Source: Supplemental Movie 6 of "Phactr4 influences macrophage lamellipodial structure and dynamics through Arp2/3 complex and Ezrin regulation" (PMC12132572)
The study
Phactr4 binds protein phosphatase 1 and monomeric actin. The authors deplete or overexpress it in cultured mouse macrophages and fibroblasts, and study membrane protrusion, migration and phagocytosis. They also test its relation to other actin regulators, including the Arp2/3 complex, which nucleates branched actin.

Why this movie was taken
It is part of the experiments on what controls where Phactr4 is in the cell. Wild-type fibroblasts express GFP-tagged Phactr4 (green, shows where the tagged protein is). Left: DMSO vehicle control. Right: CK-666, a small-molecule Arp2/3 inhibitor. The matching figure gives 100 µM CK-666, with treatment for 1 h before imaging, on fibronectin; that these details apply to the movie is likely but not stated. The figure legend calls the cells macrophages, the movie caption fibroblasts. Live fluorescence time-lapse, 61 frames; frame interval not stated and no clock is printed. Scale bar 10 µm.

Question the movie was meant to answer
How do the distribution of GFP-Phactr4 and its behaviour over time compare between cells with and without Arp2/3 inhibition?

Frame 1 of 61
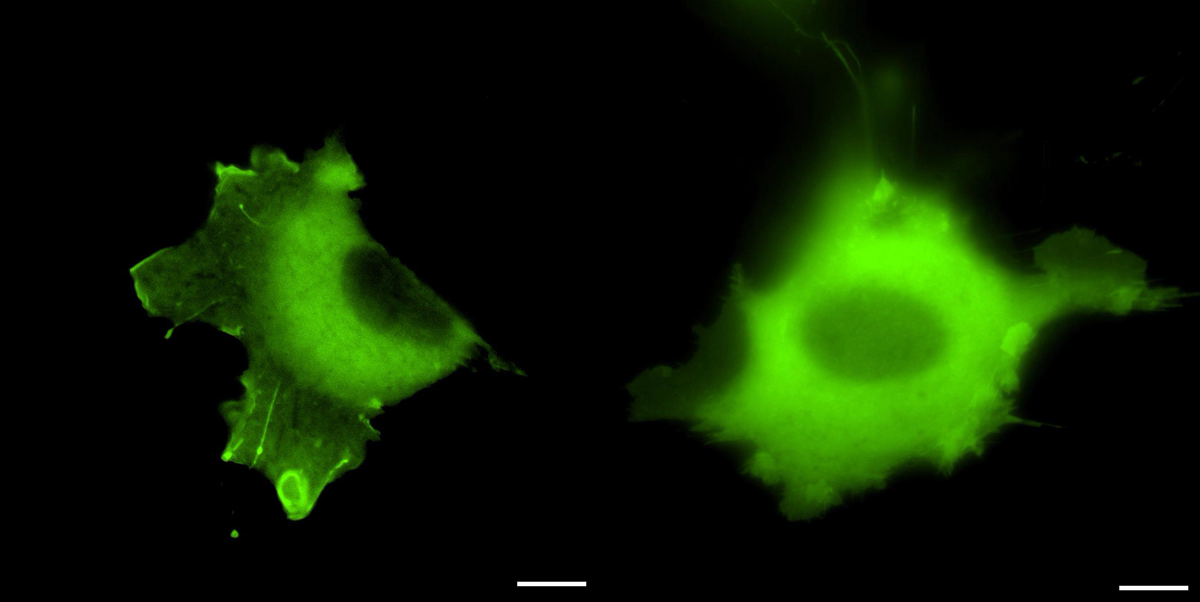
Phactr4 sits at the junction of actin supply and phosphatase signalling. In other work, its RPEL motifs bind actin monomers, and actin and PP1 compete for it, so free monomer level can set how much phosphatase it engages. In a spreading fibroblast, Arp2/3 nucleates branched filaments that push out lamellipodia and ruffles, drawing on that monomer pool. CK-666 holds Arp2/3 inactive, so the comparison asks whether Phactr4's place at the edge depends on branched actin.

In the control cell, most GFP-Phactr4 is diffuse in the thick cytoplasm around the nucleus and largely excluded from the nucleus. The thin lamella is dim, yet its margin carries sharp enriched rims at the protrusion tips and ruffles. A ring near one tip could be a circular ruffle or a forming macropinosome, and bulb-ended rods are probably filopodia or folds.

The CK-666 cell extends flat, ragged, partly spiky lamellae, but Phactr4 fills them evenly without a continuous rim; only a few patches stand out at the cell margin. That fits a loss of edge recruitment, but this cell is much brighter, probably from higher expression or thickness, and glare could mask weak enrichment. One still frame cannot show whether either edge is moving.

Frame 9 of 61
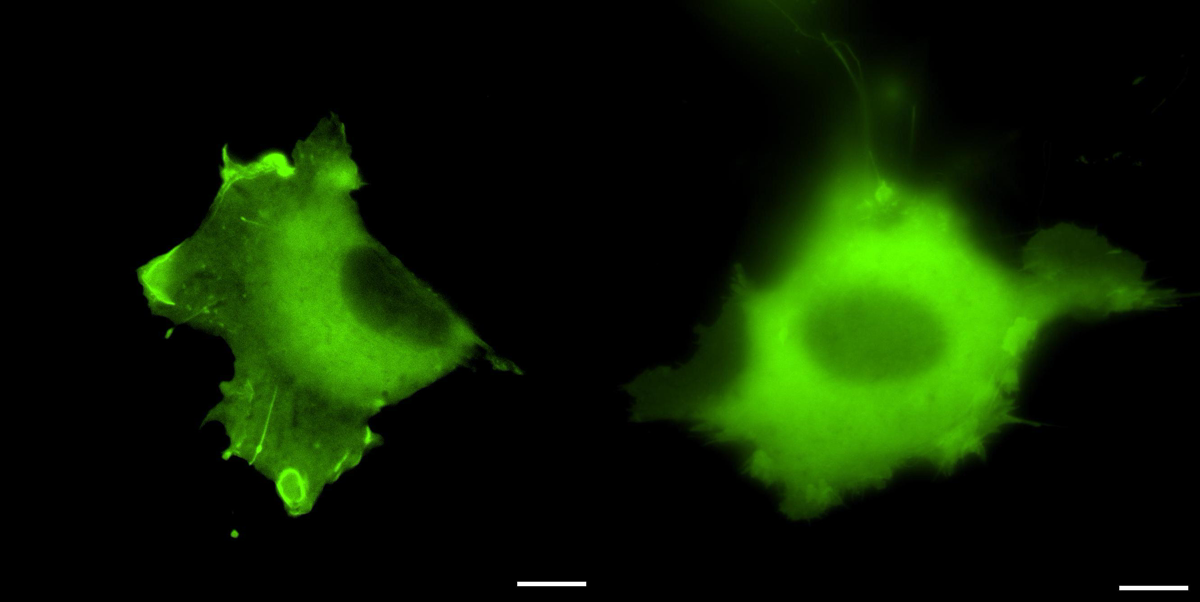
The control cell is remodelling its edge, and GFP-Phactr4 builds up where the margin ruffles. At the upper margin, thin scalloped rims merge step by step into a thick, folded band ending in a raised spike. At the side protrusion, the tip draws back about half a micrometre while its narrow rim widens into a wedge, as if the lamellipodium is lifting and folding rearward. Branched actin is probably dense there and could recruit Phactr4, although stacked membrane and cytoplasm would also brighten a fold.

Advance alone does not seem sufficient for enrichment: thin new extensions near the upper lobe and on the lower flank stay dim, without a strong rim. The lamella as a whole brightens while the perinuclear cytoplasm barely changes, so it is probably thickening, unless focus is settling. The ring's rim sharpens into a complete oval as the tip around it narrows; its centre stays open, with no inward movement yet to support macropinocytosis.

The CK-666 cell turns over roughly a third as much edge area, mainly as its side lamella creeps toward the cell body. Its marginal patches shift slightly and no continuous Phactr4 rim forms, consistent with Arp2/3 driving the ruffling in the control.

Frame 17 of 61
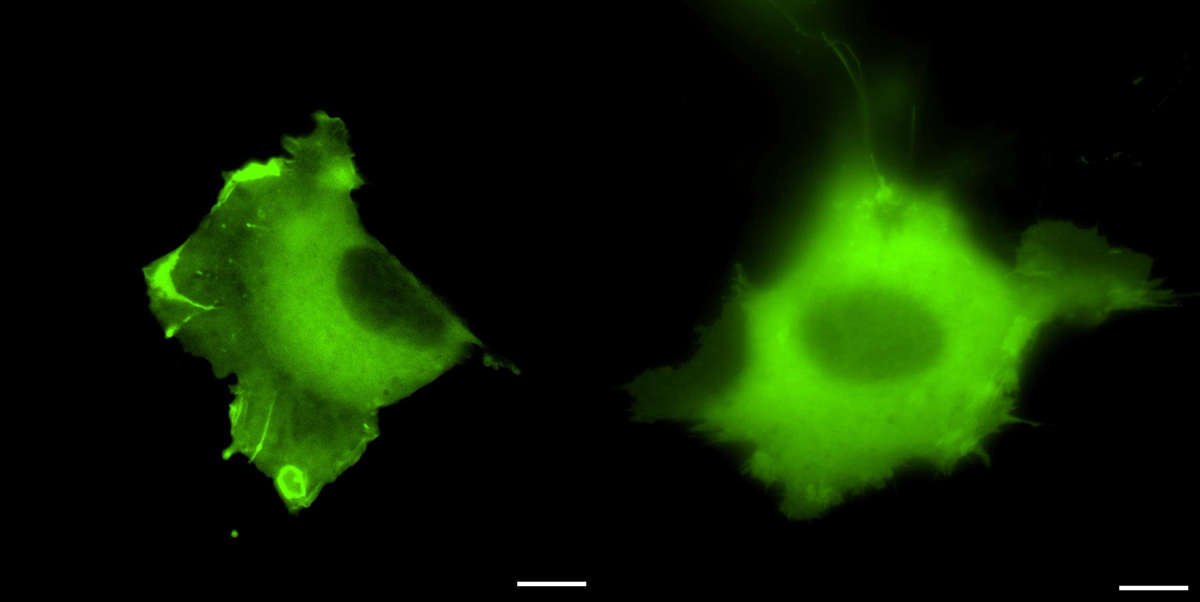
The control cell is compacting its edge folds, and GFP-Phactr4 stays packed in them. At the side protrusion, the wedge condenses into a crescent set back from the margin, then draws out into a tapering ridge toward the cell body. The crescent itself moves back by only about 1 µm, keeping pace with the withdrawing tip, so the fold is carried in with the edge while the ridge alone reaches further inward. The upper ruffle collapses its spike and compacts into a dense bar. This is probably branched actin lifting off the substrate and being drawn back, with Phactr4 bound to it or to associated membrane. Folded cytoplasm could still contribute.

Below the crescent, fresh lamella fills the concave margin and reaches a bulb-ended rod, yet stays dim, again separating advance from strong enrichment. The lower lobe folds its side veils into bright flanks; a bud grows in from the ring's rim, but the ring has not closed.

The CK-666 cell's side lamella keeps spreading, about 1 µm toward the cell body, without a Phactr4 rim. Fibroblasts depleted of Arp3 also spread in other work (PMC7882613). Folding is not wholly absent here: a short, weak ridge forms at the lamella's base and a blurred bulge swells beneath the adjoining process, possibly through incomplete inhibition or passive buckling.

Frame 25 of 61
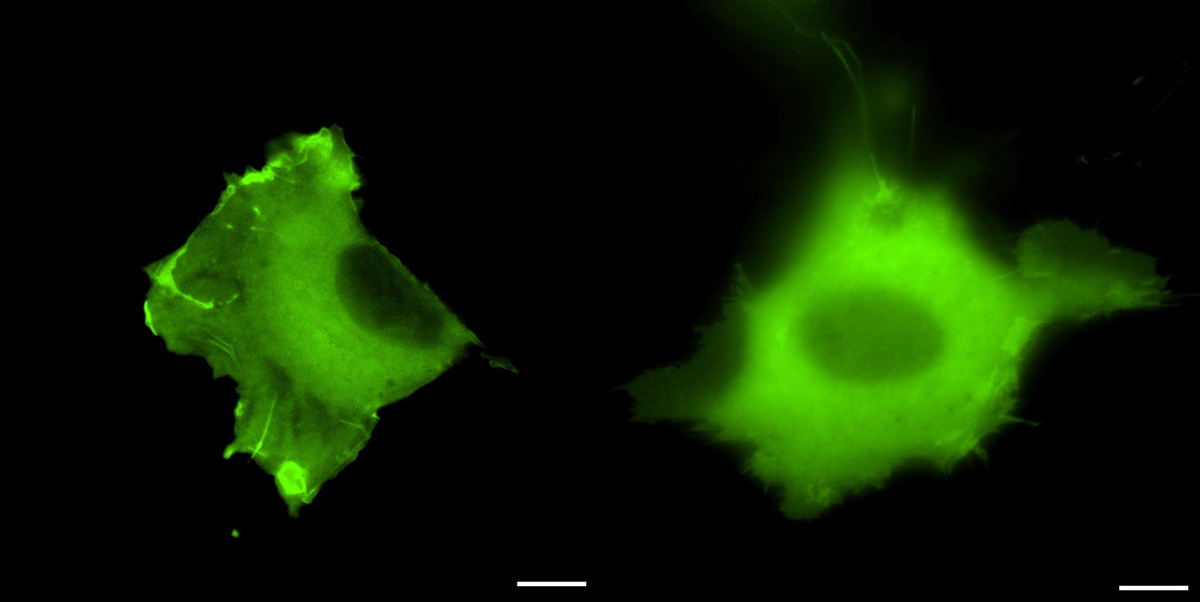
The control cell is taking down old ruffles and building new ones, and GFP-Phactr4 relocates with them rather than staying at fixed sites. The side crescent thins and its inner ridge curves into a longer, partly beaded arc, as if the fold is flattening and its actin coming apart, releasing Phactr4. The upper bar breaks into short pieces while fresh folds spread over the neighbouring lobe, filling the notch between them.

Below the crescent, the order is informative: the rod fades, dim lamella smooths the margin, and only once that edge has stopped advancing does a sharp Phactr4 rim appear on it. This suggests enrichment accompanies stalling or lifting more than spreading, though recruitment and stacked cytoplasm remain inseparable. Faint parallel streaks behind this margin are probably actin bundles or small folds.

The ring's centre is hazing over as its rim thickens, consistent with ruffle closure or collapse, but no vesicle moves inward. A thin tail begins to extend beyond it at the lobe's tip.

The CK-666 cell's side lamella stops gaining area. The ridge at its base sharpens into a short line but stays where it formed, and the bulge beneath the process flattens, leaving a few bright specks. These are small, local folds; no rim or travelling ruffle follows.

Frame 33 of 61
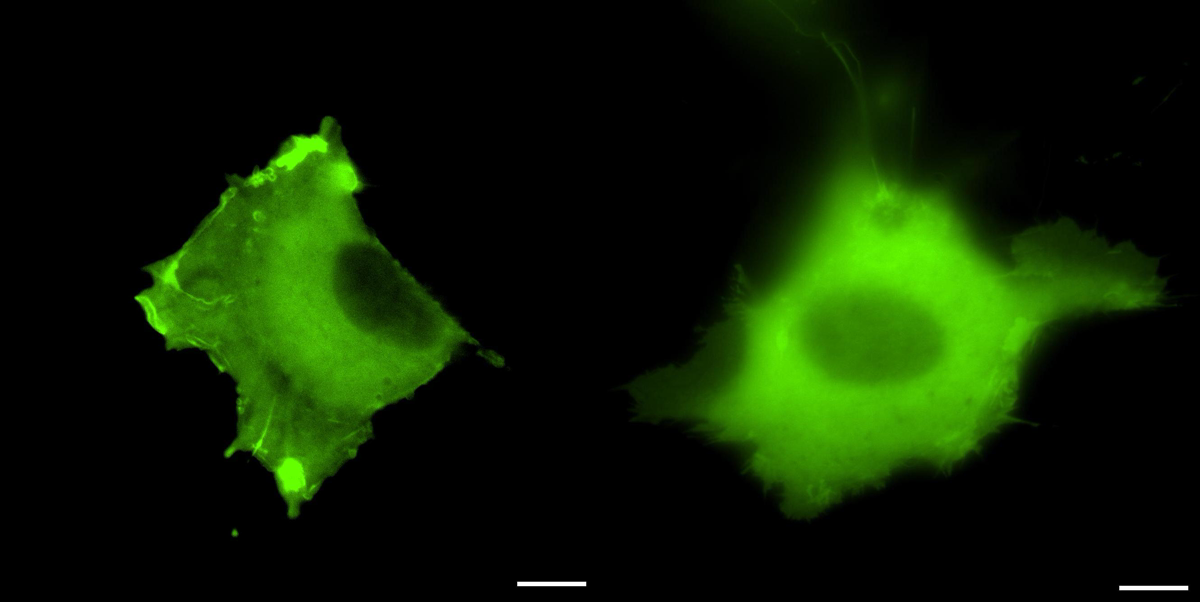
The control cell throws up and collapses another ruffle, and GFP-Phactr4 concentrates as it folds. At the upper margin, a thin veil arches outward with a dim interior and sharp rim, then falls back within a few frames into one solid, dense bar. Branched actin probably builds the veil; its collapse packs actin, membrane and cytoplasm together, so brightness there cannot be read as recruitment alone. Beside it, the remains of the older bar resolve into a chain of small Phactr4-outlined rings, and similar rings appear on the lower flank, probably curled or vesiculated fold remnants.

The side protrusion is more telling. Most of its Phactr4 rim holds still or eases back, but the upper corner pushes out by almost 2 µm into a point with its rim intact, and the rim then doubles. This qualifies my earlier link to stalling: enrichment can also accompany local advance, perhaps where branched assembly is strong. The older arc behind it keeps fading.

The lower ring becomes a solid mass, favouring collapse. A small ring newly appears inside the upper lamella, possibly a macropinosome or curled fold, and the trailing tail beside the nucleus shortens.

With CK-666, the side lamella becomes scalloped and pointed without gaining area or a Phactr4 rim, while the ridge at its base fades.

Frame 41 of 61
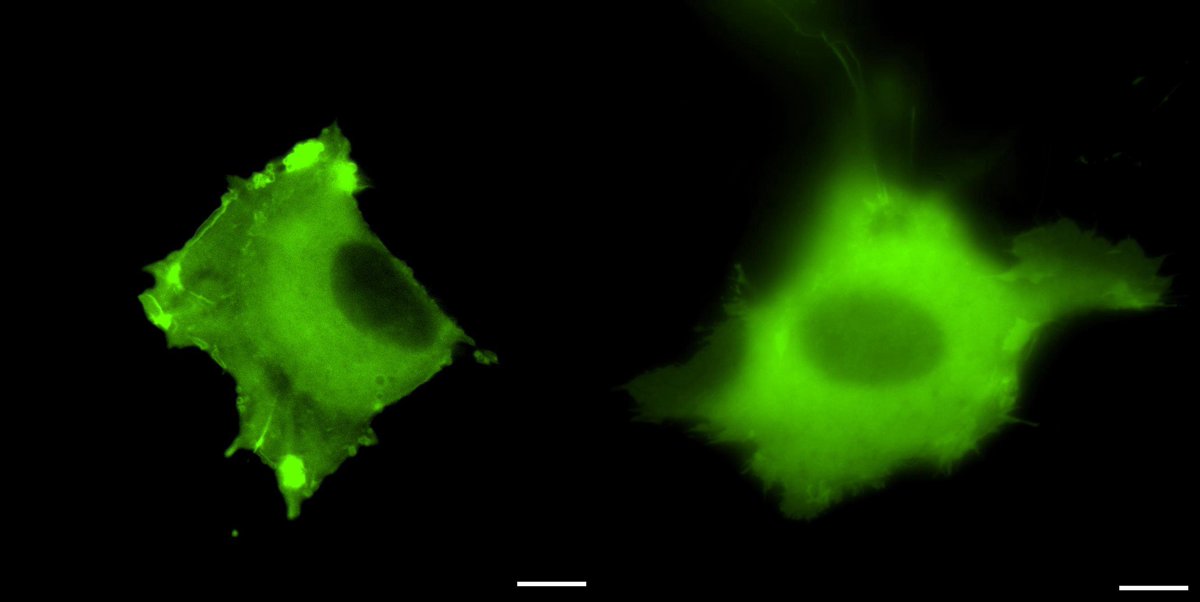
The control cell has shifted from throwing up new ruffles to collapsing existing ones, and its margin now loses clearly more ground than it gains. GFP-Phactr4 gathers into compact masses as the edge folds in. The upper bar shortens and rounds up, the neighbouring lobe thickens into a knobbly clump, and its blunt tip shrinks to a small spike. At the side protrusion, the doubled rim opens into a narrow loop; its outer side dims and signal collects at its lower corner as the tip draws back slightly. Contraction or retrograde actin flow probably packs the folds together, so cytoplasmic thickness may again add to the brightness.

The older arc keeps fading, consistent with actin disassembly releasing Phactr4. The small ring in the upper lamella enlarges, then fades into faint specks without travelling inward, favouring a collapsing fold over a maturing macropinosome. The small rings along the upper margin persist in place, and the trailing tail beside the nucleus retracts a little further.

The CK-666 cell sharpens the points of its side lamella, and small curls rearrange on its flank. Its marginal patches remain, with no comparable cycle of Phactr4-rich rims and collapse.

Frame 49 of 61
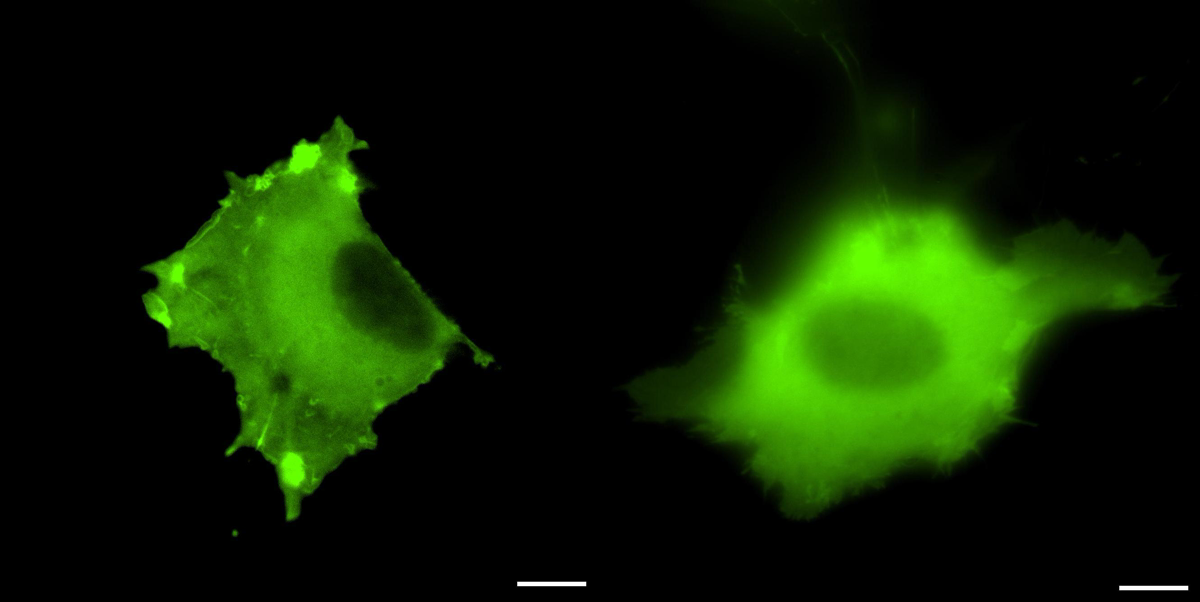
The CK-666 cell, its upper shoulder so far sagging only slowly, abruptly pulls in its upper side. The tapered shoulders leading to the long process draw down toward the nucleus by 3-4 µm within four frames, about half of that between frames 48 and 49; the cell top flattens and broadens, and GFP-Phactr4 brightens just above the nucleus. This is probably myosin II-driven contraction after adhesion there weakened, pushing cytoplasm into a thicker mound. The brightening is diffuse, without a rim or fold, so it reads as thickness rather than recruitment. The spread lamellae hold their outlines, which argues against a general focus shift as the cause, although fine detail softens gradually. Arp2/3 inhibition therefore has not immobilised this cell; what is still missing is the Phactr4-rich ruffling cycle.

The control cell keeps its dense masses near the margin while the upper tip sends out a new, dim lobe with a side spur, again showing advance without strong enrichment. The adjacent clump shrinks, the side loop stays open with its brightest signal at the lower corner, and several small curls appear in the lower lamella.

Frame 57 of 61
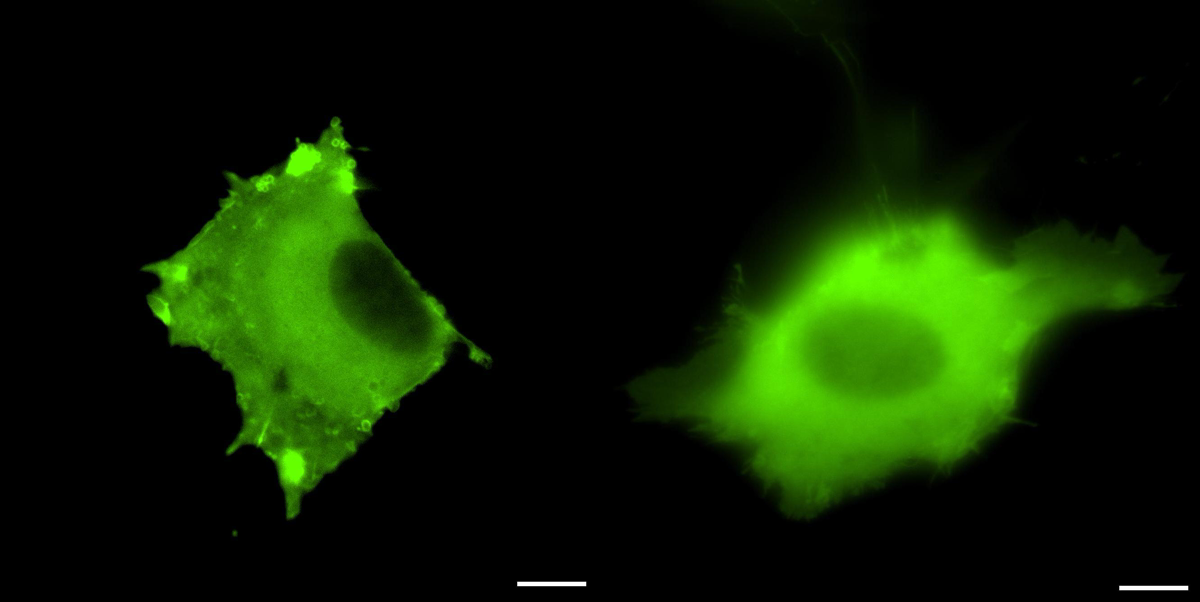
The control cell shows small-scale breakdown of its edge rather than broad ruffling, and GFP-Phactr4 outlines further small rings and beads, adding to those already lining the margin. The dim lobe at the upper tip withdraws into a narrow, beaded strand, leaving its side spur nearly detached. A ring forms beside the upper clump, more curls mark the lower lamella, and rounded blebs swell briefly on its flank; the side loop shrinks without closing, and the straight rim above it fades. The rings are probably curled remnants of collapsing lamella or small blebs; macropinosomes remain possible, but none clearly moves inward. Light stress could contribute. The dense masses persist, so Phactr4 packed there is not quickly dispersed.

In the CK-666 cell, the contraction continues and then slows: the upper shoulder sinks almost another 3 µm, mostly in the first half of this interval, and the nucleus is carried about 1 µm away from the process, showing that the cell body itself recoils rather than just its surface. The dim hollow at the process base rides down with it, and several fine retraction fibres still anchor that base while the lamellae hold their outlines. Even this shape change has brought no Phactr4-rich rims or comparable rings.

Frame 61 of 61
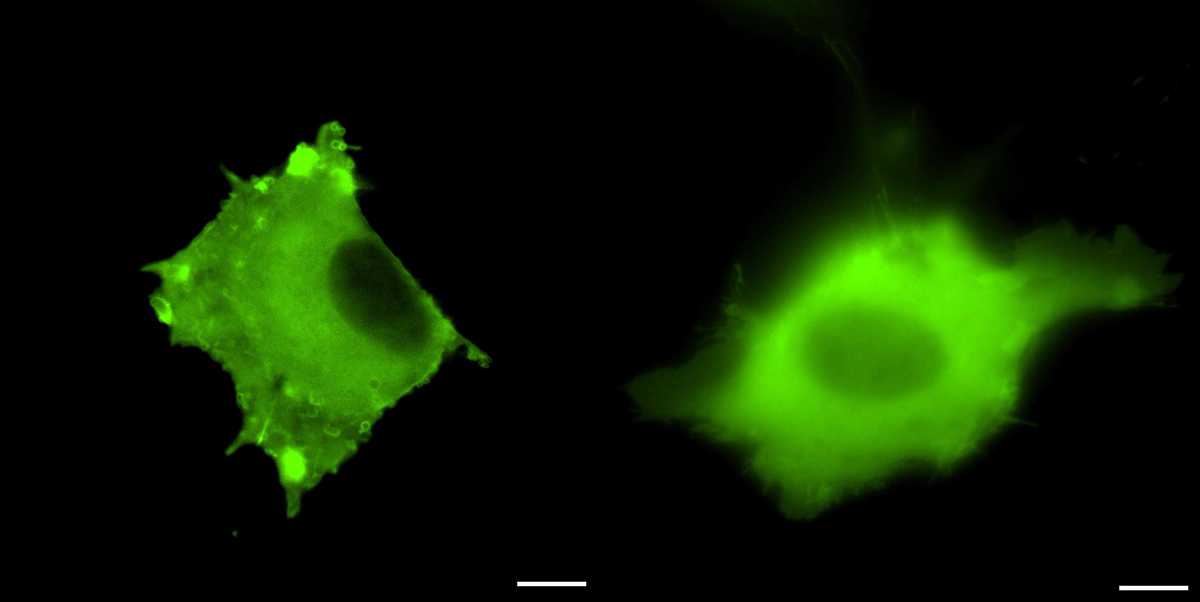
The control cell's edge settles into slow turnover of its remnants, with no fresh broad ruffle. The side loop narrows further around its dim centre, and the beaded upper strand shortens and blunts into a dim stub carrying its rings. GFP-Phactr4 sharpens on small curls within the lower lamella, and a small patch brightens beside a dim gap there only in the last frame, too late to identify. The dense masses barely change, and the rings stay almost in place, which still gives no support for macropinosome traffic.

The CK-666 cell has nearly stopped contracting. A faint, diffuse spot that has come and gone within the process since the first frames is visible again, probably out-of-focus cytoplasm or another cell part above the plane.

Across the movie, the control lamella has brightened from well under half of the perinuclear level to most of it, while the cell's spread area has fallen by about 9% from its peak, so the thin sheet has probably thickened as the margin drew in. Phactr4-rich rims and folds form and collapse repeatedly only in the control; the CK-666 cell made one weak, short-lived ridge. This is consistent with Arp2/3-driven ruffling organising the edge pool. With one cell per condition, unequal brightness and no membrane or volume marker, direct recruitment to branched actin cannot be separated from loss of the folds themselves.

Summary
Phactr4 binds actin monomers and PP1; in other work, actin and PP1 compete for it (PMC7599070). Here GFP-Phactr4 stays mostly cytoplasmic and, most clearly in the control, outside the nucleus, while in the control cell a smaller pool follows the remodelling edge. Sharp rims and a ring are present at frame 1. By frame 17 the margin has folded into a bar and a crescent with a rearward ridge, which then fade or break up, partly into small rings, as new rims form (frames 25-33). From about frames 33-49 the folds collapse into dense masses that persist, and more rings and beads line the margin by frames 57-61. The control spreads mainly up to frame 9, then loses about 9% of its area from frame 17 while its thin lamella brightens relative to the cell body, probably by thickening. Branched-actin assembly followed by retrograde flow or contraction probably drives this sequence.

The CK-666 cell keeps scattered marginal patches and an edge that moves far less. Its side lamella spreads slowly (frames 1-21, about 17% in area) and then only becomes pointed; a weak ridge at its base and a bulge beneath the process come and go (about frames 9-33). Its upper side sinks abruptly at frames 46-53, carrying the nucleus about 1 µm, and nearly settles by frame 61. It is therefore still mechanically active, with contraction probably myosin-driven.

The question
The movie answers this partly. In the control, GFP-Phactr4 concentrates in rims, folds and later compact masses that form, move and collapse (frames 1, 17, 33, 49, 61). In the CK-666 cell it stays mainly diffuse, with marginal patches and one weak, stationary ridge but no such cycle, even while the lamella spreads (frames 1-21) or the body contracts (frames 46-53). This fits Arp2/3 activity organising the dynamic edge pool. In the paper's companion movie, another GFP-Phactr4 fibroblast also has bright ruffling margins, while GFP alone shows none; that GFP cell hardly ruffles, so it does not control for fold thickness.

It does not show whether Phactr4 is recruited by branched actin or simply fills ruffles that CK-666 removes. A third route is membrane: other work places Phactr3 and Phactr4 at the plasma membrane through their N-terminus (PMC4236165), so folded membrane could itself concentrate it. There is one cell per condition, no pretreatment view and no volume marker, and the brighter, thicker CK-666 cell could hide weak enrichment.

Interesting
1. Advance and enrichment separate in the control: some new lamella is dim (frames 17, 49), a rim appears on one edge just as it stops advancing (frames 22-25), yet one corner later advances almost 2 µm with its rim (frames 25-30). Phactr4 may mark a particular actin state or edge folding rather than protrusion itself. Moderate confidence in the pattern, low in the cause. Test: ratio GFP-Phactr4 to a volume marker, with membrane and Arp2/3 markers, and try actin-binding and N-terminal mutants.

2. Dense masses outlast the thin rims (frames 33-61). Phactr4 may be held there by stable actin or membrane, or may exchange freely within thick folded cytoplasm. Persistence is clear; retention is uncertain. Test: FRAP with free GFP as a control, and 3D imaging.

3. Small rings form in the control where folds break up, first around frames 28-31 on the upper margin and lower flank, then at more sites by frames 57-61, without clear inward movement. They could be curled lamella, blebs or stalled macropinosomes, or a response to light. Confident they appear, unsure what they are. Test: dextran uptake, a membrane dye, and a lower light dose.

